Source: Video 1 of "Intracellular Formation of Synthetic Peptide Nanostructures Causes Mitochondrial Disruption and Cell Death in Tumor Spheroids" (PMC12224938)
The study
The authors add synthetic peptide precursors ("iso peptides") to cultured human MDA-MB-231 triple-negative breast cancer cells and tumor spheroids. The precursors carry a TAT cell-penetrating sequence and are designed to be cut by glutathione in the cytosol, giving linear peptides able to self-assemble. The authors test what this does to the cells.

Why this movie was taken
It is part of the basic description of how living cells in 2D culture respond to the precursors. Cells receive a 5:1 mixture of precursor 1a (Fmoc, not the fluorescent label) and 1b (Coumarin 343), 50 µM total. Cyan is Coumarin 343, so it reports peptide, whether or not converted or assembled; no other marker is shown. Single panel, confocal live imaging. The printed clock (h:min:s) runs from about 4 min to 1 h 38 min, apparently time since peptide addition, though this is not stated. The scale bar is unlabelled; the related figure uses 50 µm bars, but it is unsure that this applies here.

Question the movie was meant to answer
Where does the peptide signal appear over time, what form does it take, and do the cells change?

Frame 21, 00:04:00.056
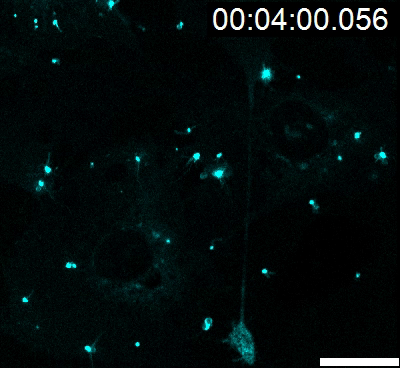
These are MDA-MB-231 cells, spread, migratory breast cancer cells, meeting a peptide built to exploit their own chemistry. TAT is rich in arginine and lysine, so it binds anionic surface glycans such as heparan sulfate and enters by endocytosis or directly across the membrane. Peptide held in endosomes must escape before it meets the millimolar glutathione of the cytosol, which should cut the precursor into a linear form able to assemble. Coumarin 343 alone cannot separate precursor from product.

Peptide is already clumped when the clock starts at zero: bright foci, several with wavy tails, lie in a faintly labelled medium where cell bodies are only dark shapes. They are probably aggregates settling on the membrane and its thin projections; the tails could be drawn-out membrane or peptide fibres formed outside cells. Cytoplasm brightens from about 2 min, so the foci come first. By 4 min two cells show dark, rounded nuclei ringed by weak, patchy signal, while another cell body stays darker than the medium, so it lies in the plane but still excludes peptide. One dark nucleus holds nucleolus-like bodies, consistent with the nucleolar accumulation of the parent HIV Tat protein (PMC2440370). A long, thin process ends in a labelled swelling, probably a tether or retraction fibre. The labelled cells still look spread, with no visible blebbing.

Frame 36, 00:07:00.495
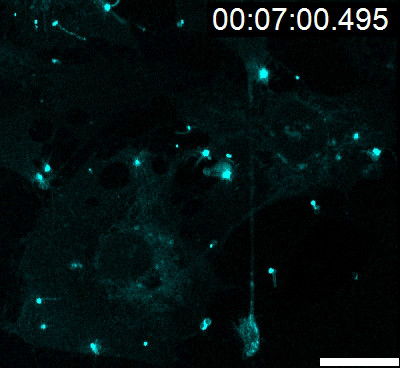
Peptide signal is now spreading through the cell bodies rather than sitting only in foci. In the cell with the large dark nucleus, the haze thickens steadily, most of all in a mottled zone beside the nucleus, and its margins become traceable; a neighbour brightens too. A smooth rise suggests peptide reaching the cytosol or internal membranes, where glutathione could cut it, though conversion and assembly remain unseen. Arginine-rich peptides are known to enter other cells from membrane "nucleation zones", so the foci may be entry sites. Most persist, but a few dim.

The large nucleus is also losing its darkness, going from about half the brightness of the cell's thin cytoplasm at 4 min to equal by 6 min. The neighbour's nuclear outline blurs while its nucleolus-like bodies remain. Peptide may be entering both nuclei, which small peptides can do through nuclear pores, or lying above or below them.

The tails lengthen and swing, one growing severalfold within about two minutes. They could be flexible membrane tubules or peptide fibres. Rounded dark areas also stand out, either new vacuoles or existing compartments revealed by the brighter cytoplasm. The recognisable cells remain spread.

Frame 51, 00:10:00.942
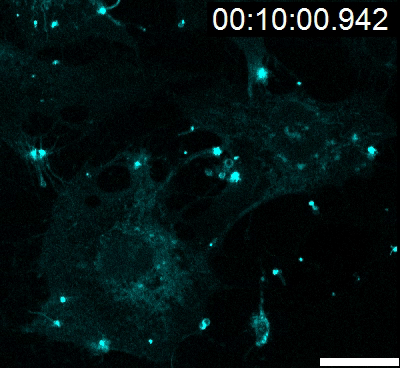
The large-nucleus cell is starting to pull in its edge. Its outer margin draws steadily toward the nucleus over three minutes, and labelled foci along that side move inward with it, so they are probably attached to the cell. Beside the neighbour, two foci move the other way and fine threads stretch across the widening gap, as retraction fibres do when adhesions hold while the edge withdraws. Actomyosin contraction or weakened adhesion could drive this; ordinary migration could too, so toxicity is not shown.

The long process loses its middle stretch between 8 and 9 min, leaving a stump and the detached-looking swelling, so it snapped or left the plane. Near the cell junction, a hazy patch resolves into small rings with peptide at their rims, probably vesicles or membrane blebs.

Peptide keeps building up in the mottled perinuclear zone, while the nucleus stays dimmer. A focus beside it fades, by dispersal or defocus. Some of the dark areas I called vacuoles may be gaps between cells, since threads border or cross them.

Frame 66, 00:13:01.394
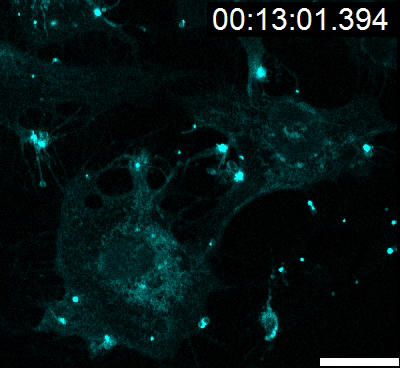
The large-nucleus cell keeps withdrawing, and the pattern now points to tension against uneven anchorage. Its outer side has drawn in steadily and become smoother and sharper, bowing inward above a corner that lags behind. In other adherent cells, such arcs form when actomyosin pulls an edge taut between remaining adhesions. The attached foci move inward too, while the foci pair beside the cell drifts farther off; a bulb-tipped thread between them lengthens because its bulb stays put, as a tether held at one end would.

At the cell's far end, the dark openings sharpen and are crossed or bordered by thin strands, favouring gaps opening in or between thinning lamellae, though the smallest could still be a vacuole. Near the junction, the rings deform into a less regular cluster in the last minute or so, consistent with soft, membrane-bound structures.

Peptide continues to build up beside the nucleus, still mottled, with no evident fibres there. The cell remains attached without widespread blebbing, so contraction is clear but injury is not.

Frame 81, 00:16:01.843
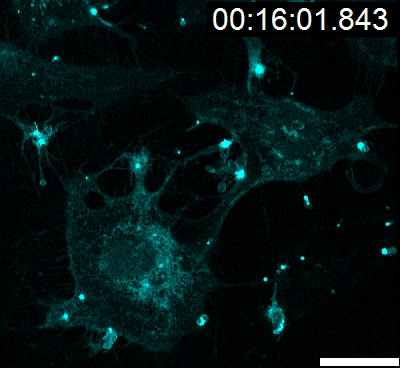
Both cells now carry thin-walled, hollow blisters beside the bright foci, so local membrane blebbing is becoming the better explanation for the earlier rings. The clearest forms at the neighbour's margin: a hazy lobe beside its far focus at 13–14 min turns hollow by 15 min and expands by 16 min into a large, faint ring, so it inflated from the cell rather than drifting in. A vesicle sharpens below the cluster near the junction, and a lobe opens on a distant focus. Peptide marks their rims more than their interiors, as expected if it binds membrane around watery contents. Locally weakened attachment of membrane to cortex, or peptide stress on the bilayer, could inflate them.

Retraction now includes the neighbour, whose margin beside the new ring pulls in to a smooth arc. The large-nucleus cell's outer edge keeps withdrawing, and the lamella joining the cells opens further into holes and strands, supporting gaps over vacuoles.

The perinuclear peptide is resolving into a fine meshwork with short, thread-like elements. Mitochondria or endoplasmic reticulum taking up peptide would look like this; in the same study's Supplemental Video 2, peptide accumulates on an unnamed marker with mitochondrial shape.

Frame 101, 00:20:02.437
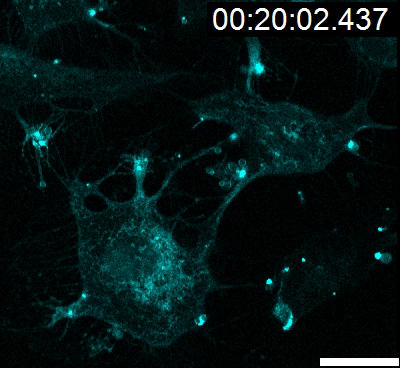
Both cells keep contracting while their adhesions hold at a few points. The large-nucleus cell's outer edge moves in steadily, leaving fine threads across the vacated ground, probably retraction fibres. Its trailing corner narrows into a branched stalk, and the process toward the neighbour thins to a neck with a frayed tip. The neighbour's far corner is drawn inward with its bright focus.

The large ring is gone within a minute. A faint elongated patch appears nearby by 18 min and then fragments, so the ring was perhaps a blister that burst or collapsed, or one that drifted out of plane. Near the junction, by contrast, blisters persist as separate, rounder vesicles around their focus.

Peptide grows denser around the large nucleus and blurs its outline, through nuclear entry or overlying cytoplasm. A third cell now begins to take up peptide. Its body had been a dark silhouette in this same plane, darker than the medium until about 12 min; it passes the medium by 17 min and brightens steadily as weak haze. Delayed entry explains this better than a different height, so cells differ in how long they keep peptide out. It lies beside the swelling I called detached-looking, so that swelling and its neighbouring foci may belong to this cell.

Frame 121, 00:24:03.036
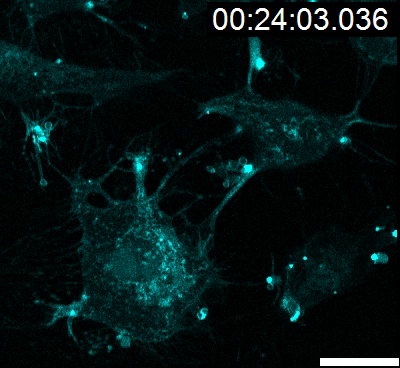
Peptide inside the large-nucleus cell is changing from a mottled, partly thread-like meshwork into discrete grains, clearest beside the nucleus in the last two minutes. Mitochondria loaded with peptide and breaking up would give this pattern: in the same study's Supplemental Video 2, peptide builds up on a mitochondria-like marker while that network fragments into grains. Assembling peptides aimed at mitochondria fragment them in HeLa cells (PMC5479829). No organelle marker is shown here, so endosomes, lysosomes or small cytosolic assemblies remain possible. The nuclear area keeps a smoother glow, so any nuclear peptide looks diffuse.

Contraction continues in both cells. The large-nucleus cell's outer edge becomes toothed where a comb of retraction fibres holds it, while its opposite margin pulls back from a focus that stays put, so that focus is probably anchored to the substrate or a remnant. The lamella there frays into strands converging on a narrow node. The neighbour draws in both ends and its far corner thins to branched threads.

At the cell's lower edge, paired hollow blisters give way to a filled-looking one, perhaps from peptide leaking in or a different optical section. The swelling shifts with the third cell's margin, supporting that they are joined.

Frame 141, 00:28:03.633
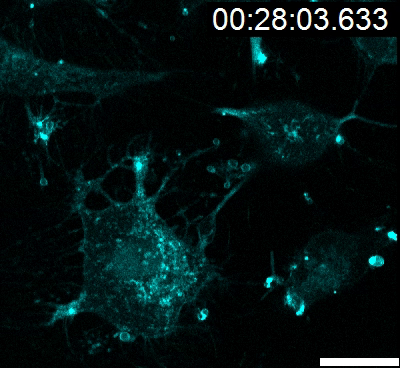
The neighbour is losing its side connections and drawing into a more compact body. The thick process reaching it from beyond thins to a thread by 26 min and no longer meets it by 27 min. The bridge from the large-nucleus cell also parts from it, leaving a free end tipped by a small peptide-rimmed ring, perhaps membrane resealing after the tether let go. Its far corner tapers to a spike and its margin blurs, as expected if a contracting cell thickens and lifts above the focal plane; that same lift could hide surviving links.

The bright junctional focus fades within two minutes while its hollow vesicles stay, so the vesicles no longer need it, though it may simply have left the plane.

The large-nucleus cell stays anchored, its strands framing rounder openings. Its peptide grains persist, making a brief focus shift less likely. The filled blister at its edge is hollow again, favouring an optical-section effect over leakage.

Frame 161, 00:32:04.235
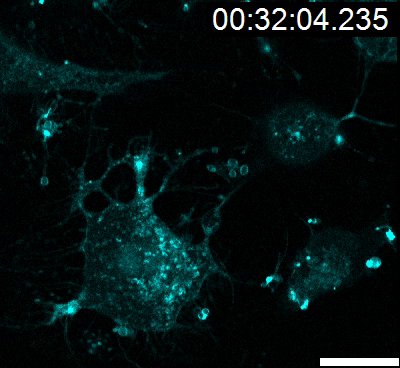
The neighbour is now rounding up: its tapered corner draws in over about three minutes, leaving only a faint thread by 32 min, and its body becomes nearly circular. Released adhesion under sustained cortical tension would do this. Rounding is lopsided because the forked process on the opposite side still holds it, apparently to another cell. I overstated its detachment earlier, since a second strand from the large-nucleus cell still reached its margin at 28 min; that strand now thins and fades at its far end, by stretching, release or the cell lifting out of plane.

Inside the neighbour, short, wormlike peptide-bearing structures give way to rounder grains, and grains in the large-nucleus cell become coarser and brighter. Worms turning into grains is how mitochondria look as they fragment and swell, so peptide-loaded mitochondria fit best; fusing endosomes or growing assemblies remain possible without a marker.

The third cell also compacts, and a paired focus moves toward it on a thin thread, as if reeled in. Contraction is thus shared, but cells differ in how long their anchors last.

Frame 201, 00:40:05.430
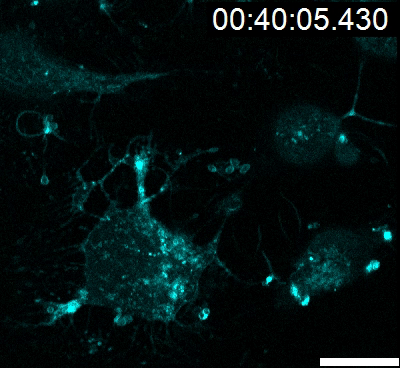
Peptide in the large-nucleus cell is being regrouped: grains scattered beside the nucleus gather into coarse clumps, mostly after 34 min, leaving clearer cytoplasm near the edge. Crowding in a contracting cell would explain this, as would collapse of damaged mitochondria toward the cell centre or motor-driven clustering of endosomes and lysosomes; aggregating assemblies remain possible. The third cell now gains similar grains. The smooth nuclear glow drops by about half between 32 and 36 min, too abruptly for slow export, so much of it may have been peptide above or below the nucleus, with the focal plane since changed.

The neighbour stays round and grows a smooth lobe from about 33 min. Unlike the hollow blisters, the lobe is filled with haze and lacks grains, as expected of a cytosol-filled bleb pushed out by cortical pressure. Its last visible link to the large-nucleus cell is lost by about 36 min.

At the distant focus, a small ring expands into a wide loop over several minutes, either a thin-walled blister or a lengthening membrane tubule; a peptide fibre is less certain. The large-nucleus cell remains anchored, its supporting strands thinning.

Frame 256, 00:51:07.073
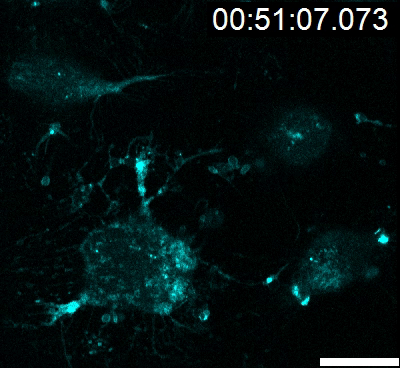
Contraction is now breaking anchors in cell after cell. The neighbour loses its last visible tie: by 47 min its forked process has lost one arm and the remnant withdraws outward, leaving the cell round and free-looking. Its lobe holds its size to 42 min, is a smaller sphere on a short thread at 43 min and is gone at 44 min. Shedding fits this abrupt change; a bleb pulled back by its new actin cortex usually retracts over 1–2 min (PMC4632591), so retraction or leaving the plane is also possible. An elongated fourth cell pulls its rear into view as a blunt margin, with fine fibres fanning from its neck, so the response is spreading or simply slower there.

The large-nucleus cell's corner toward the third cell collapses within a minute at 46–47 min, leaving a thread, and a torn remnant beyond it recoils at the same time, as a tether under tension would. Its stalk narrows to a neck. Its peptide clumps end up crowded against that rounder edge, partly because the edge moved to them; no fibres are evident inside.

The distant loop opens at 41 min, curls again at 42 and 44 min, and is a straight arm by 46 min. It is a flexing filament, either a membrane tubule or a peptide fibre, not a blister.

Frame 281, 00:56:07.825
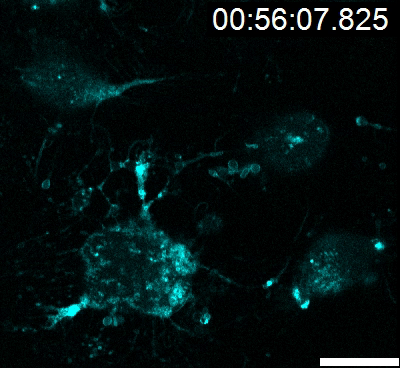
The large-nucleus cell has nearly stopped contracting: its outline and peptide-rich anchors barely move, as if cortical tension now balances the remaining adhesions. Movement inside it has slowed as well. Its grains brighten and sharpen but keep their places, so the pattern is nearly the same from one minute to the next, whereas half an hour earlier it was rearranged within minutes. The central nuclear area stays dim. The two edge clumps resolve into a mesh of small, partly ring-like units, which favours packed, swollen organelles such as mitochondria or endosomes over solid assemblies, though resolution is limiting and no fibres are evident.

The fourth cell is contracting fastest, its blunt rear drawing steadily toward the neck and tapering while grains gather there. This supports a delayed version of the same response.

The neighbour shifts from nearly circular to oval by 54–56 min as its hazy side bulges and its section grows by about half. A broad bleb would do this, as would the cell tilting in the plane. A short labelled structure flickers in and out beside it, probably a loose filament. A hazy vesicle nearby sharpens into a ring by 53 min, probably a focus change. The distant focus fades around 54 min, leaving a thread and bulb, consistent with a flexible filament.

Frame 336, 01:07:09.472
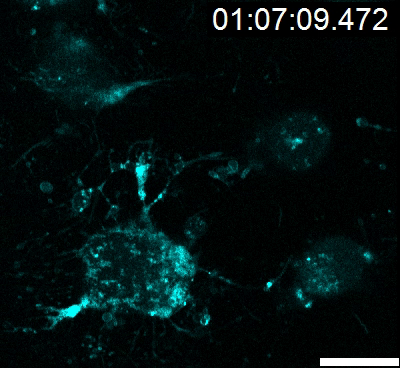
The third cell is now rounding up, repeating the neighbour's response later. Its peptide-rich anchors on opposite sides move inward and dim, mostly after 59 min, and its tapered outline becomes nearly circular by 67 min. Released adhesions under cortical tension would do this; dimming probably also reflects the cell lifting out of plane. The neighbour's bulging side draws back and it is nearly round again, with a faint haze left beside it, so its oval phase was transient. A short labelled structure still comes and goes there.

The fourth cell is reorganising more than shortening: peptide condenses at its neck while a hazy patch builds up farther back from about 58 min, perhaps a bulging, taller cell body or a large bleb entering the plane.

The large-nucleus cell stays anchored with its clumps and grains in place, supporting a balance of forces and a still interior. A hazy body drifts to its edge and resolves into a rounded, grain-bearing vesicle, while a small bulb beyond the opposite side swells into a filled-looking sphere by 65–67 min. Detached membrane fragments may be rounding up; no peptide fibres are evident inside the cells.

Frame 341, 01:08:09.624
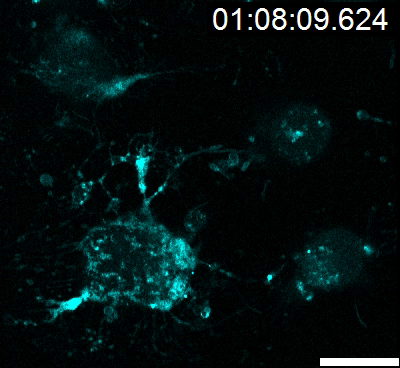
The cells hold their positions through this minute. The whole field moves together, as a stage or sample shift would make it, so this is not migration. The large-nucleus cell keeps the same outline, stalk and peptide-rich anchors relative to its surroundings, which fits cortical tension still balanced by the remaining adhesions. The neighbour and third cell stay round, without new blebs, and the fourth cell keeps its bright neck.

Peptide-bearing grains in the large-nucleus cell keep the same pattern, with no net transport. Mitochondria, endosomes and lysosomes of healthy cells usually shift visibly within a minute, so such stillness suggests organelles that are crowded, damaged or short of energy. The rounded fragments beside the cell neither swell nor collapse, so they are stable on this timescale. The fine thread between the bulb and the third cell becomes less visible, probably by bending out of plane; rupture is not established.

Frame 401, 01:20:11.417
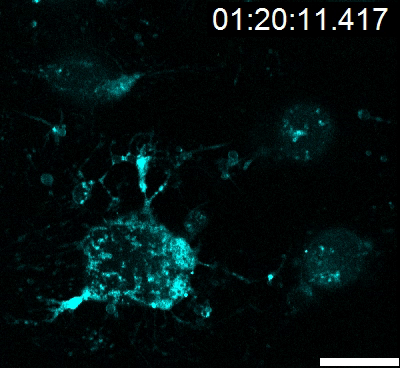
The fourth cell now joins the contraction. The hazy bulge behind its neck fades, mostly between 68 and 76 min, and by 80 min its body is a compact spindle. Its tapered neck draws back and blunts, leaving a thin thread as retraction fibres do, while its dense peptide spreads over a wider zone. Actomyosin tension on the last anchors would explain this, though a changed optical section probably contributes to the loss of haze.

The third cell's peptide-rich spot on its outer margin dims, so that anchor is probably releasing or lifting out of plane. The spot at its base softens from about 70 min, and a faint, thin-walled hollow lobe stands out there by about 80 min. Membrane parting from the cortex would form such a blister, so even a rounded cell's surface is still changing. The neighbour stays round.

The large-nucleus cell holds its outline, stalk and clumps, so its contraction has plateaued with peptide still stored in grains that keep their places and no evident fibres. The strand arching from its stalk toward the neighbour remains beaded near the cell but shows a faint gap farther out by 80 min, from thinning, rupture or defocus.

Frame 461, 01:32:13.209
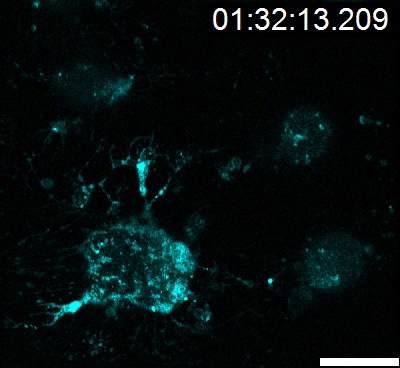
The cells have settled into a nearly static, contracted state. The large-nucleus cell keeps its outline, stalk and peptide-rich anchors for 12 minutes, and the neighbour and third cell stay round, with neither respreading nor new blebs; the third keeps the hollow lobe at its base.

Movement inside the cells stays low, as it has since about 52 min. Grains and chains in the large-nucleus cell keep almost the same pattern over these 12 minutes. Organelles normally shift within minutes, so transport may have stalled through energy loss from damaged mitochondria, cytoskeletal damage, crowding or a cytoplasm stiffened by assembled peptide. Cell death is possible but not shown. The neighbour's branched clump is also still, but it is probably the nucleolus-like body seen in its nucleus from the first minutes, so its stillness says little about transport. The lower edge clump still resolves into small rings, supporting packed organelles, and no fibres are evident.

The fourth cell's trailing thread fades and its body dims, possibly a late loss of its anchor. Brightness dips near 24 and 32 min past the hour affect many structures, with recovery after the first, so they probably reflect focus rather than peptide loss. The thread on the distant focus disappears and returns, as a flexible filament crossing the plane would.

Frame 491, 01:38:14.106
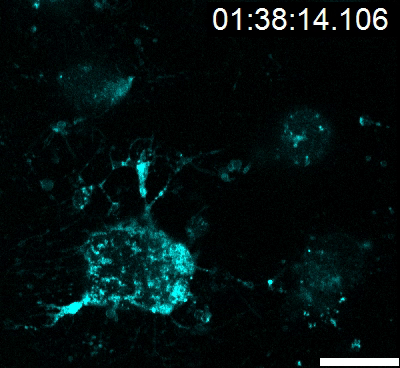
The third cell probably now becomes leaky, so the settled state I described was not stable for every cell. Its smooth haze falls by about half between 93 and 98 min, most steeply between 94 and 95 min, while its round outline and inner grains remain visible. In that same minute the hollow lobe at its base loses its shape, and bright grains appear below the cell and beyond its edge, staying almost where they fall. Other cells keep their brightness, so a field-wide focus change does not explain this. Rupture of the lobe would open a way for cytosolic peptide to dilute away and for vesicles or assemblies to spill, while the cell body stays in shape. Tilting or lifting is the alternative, and some grains may be debris, since one bright clump arrives well away from the cell at 96 min; a dye that enters only leaky cells would decide it.

The large-nucleus cell and neighbour keep their shapes and grain patterns, so any lysis is late and uneven between cells. The strand from the large-nucleus cell's stalk looks more continuous again, favouring defocus over rupture earlier, and the fourth cell regains brightness, weakening my anchor-loss reading.

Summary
MDA-MB-231 cells take up a TAT-bearing peptide that cytosolic glutathione is designed to cut into a self-assembling form. When the clock starts, peptide already sits in bright foci with wavy tails, while cell bodies are dark. Cytoplasm brightens from about 2 min, and by 16 min peptide forms a perinuclear haze with a fine meshwork, while hollow, peptide-rimmed blisters swell near foci. From about 22 min the meshwork breaks into grains, which gather into clumps after 34 min and barely move from about 52 min. Peptide-loaded, fragmenting mitochondria fit best, because in the same study's Supplemental Video 2 peptide builds up on a mitochondria-like marker that fragments; endosomes or lysosomes are not excluded.

Contraction begins by 10 min, soon after the cytoplasm brightens. Margins withdraw, leaving threads like retraction fibres, as if cortical tension were pulling against the last adhesions. The neighbour rounds by 32 min and the third cell, which excluded peptide longest, by 67 min; the fourth is a compact spindle by 80 min. The large-nucleus cell stays anchored and plateaus from about 50 min. By 92 min most cells are nearly static. The third then loses about half its smooth haze between 93 and 98 min and grains appear outside it, though its outline remains, possibly lysis.

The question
The movie answers this partly. Location and cell response are clear: peptide appears first in foci (from the start), then in cytoplasm (from 2 min), then in grains (24 min) and clumps (40 min onward). Cells retract, round up and lose connections, and do not recover. Its form is only partly resolved: haze, meshwork, grains and small rings, with no evident intracellular fibres, though assemblies below the resolution limit cannot be excluded. Flexible threads on foci outside the cells could be membrane tubules or peptide fibres. Nucleolus-like bodies in the neighbour support some nuclear entry, without proving it. Coumarin 343 cannot show cleavage or assembly, and without untreated or non-cleavable controls, neither peptide nor imaging light can be assigned as the cause. Death is suggested in one cell, not shown.

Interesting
1. *Stalled interior.* The large-nucleus cell's grains were rearranged within six minutes in the first half hour but keep nearly the same pattern from about 52 min to the end. Failing mitochondria, cytoskeletal damage or cytoplasm stiffened by assemblies could do this. Immobility is fairly sure, its cause unknown. Label mitochondria and lysosomes, measure ATP and membrane potential, and track injected inert beads, comparing a non-cleavable precursor.

2. *Hollow, peptide-rimmed vesicles.* They form near bright foci from 9 min; one inflates from the neighbour's margin between 13 and 16 min and is gone a minute later, while others outlast their focus. Peptide may be detaching membrane from cortex or stressing the bilayer. The rings are clear; the mechanism is a guess. Image membrane and actin markers in 3D, with a TAT-only control.

3. *Uneven timing.* The third cell stayed darker than the medium until about 12 min, rounded some 35 min after the neighbour, and is the one that may lyse, yet the brightest cell stayed anchored. Delayed entry may delay the response, and adhesion strength may matter as well as peptide load; this is weak evidence from four cells. Measure uptake, glutathione and focal adhesions in many cells, vary substrate adhesiveness, inhibit myosin, and add a leak dye to time lysis.

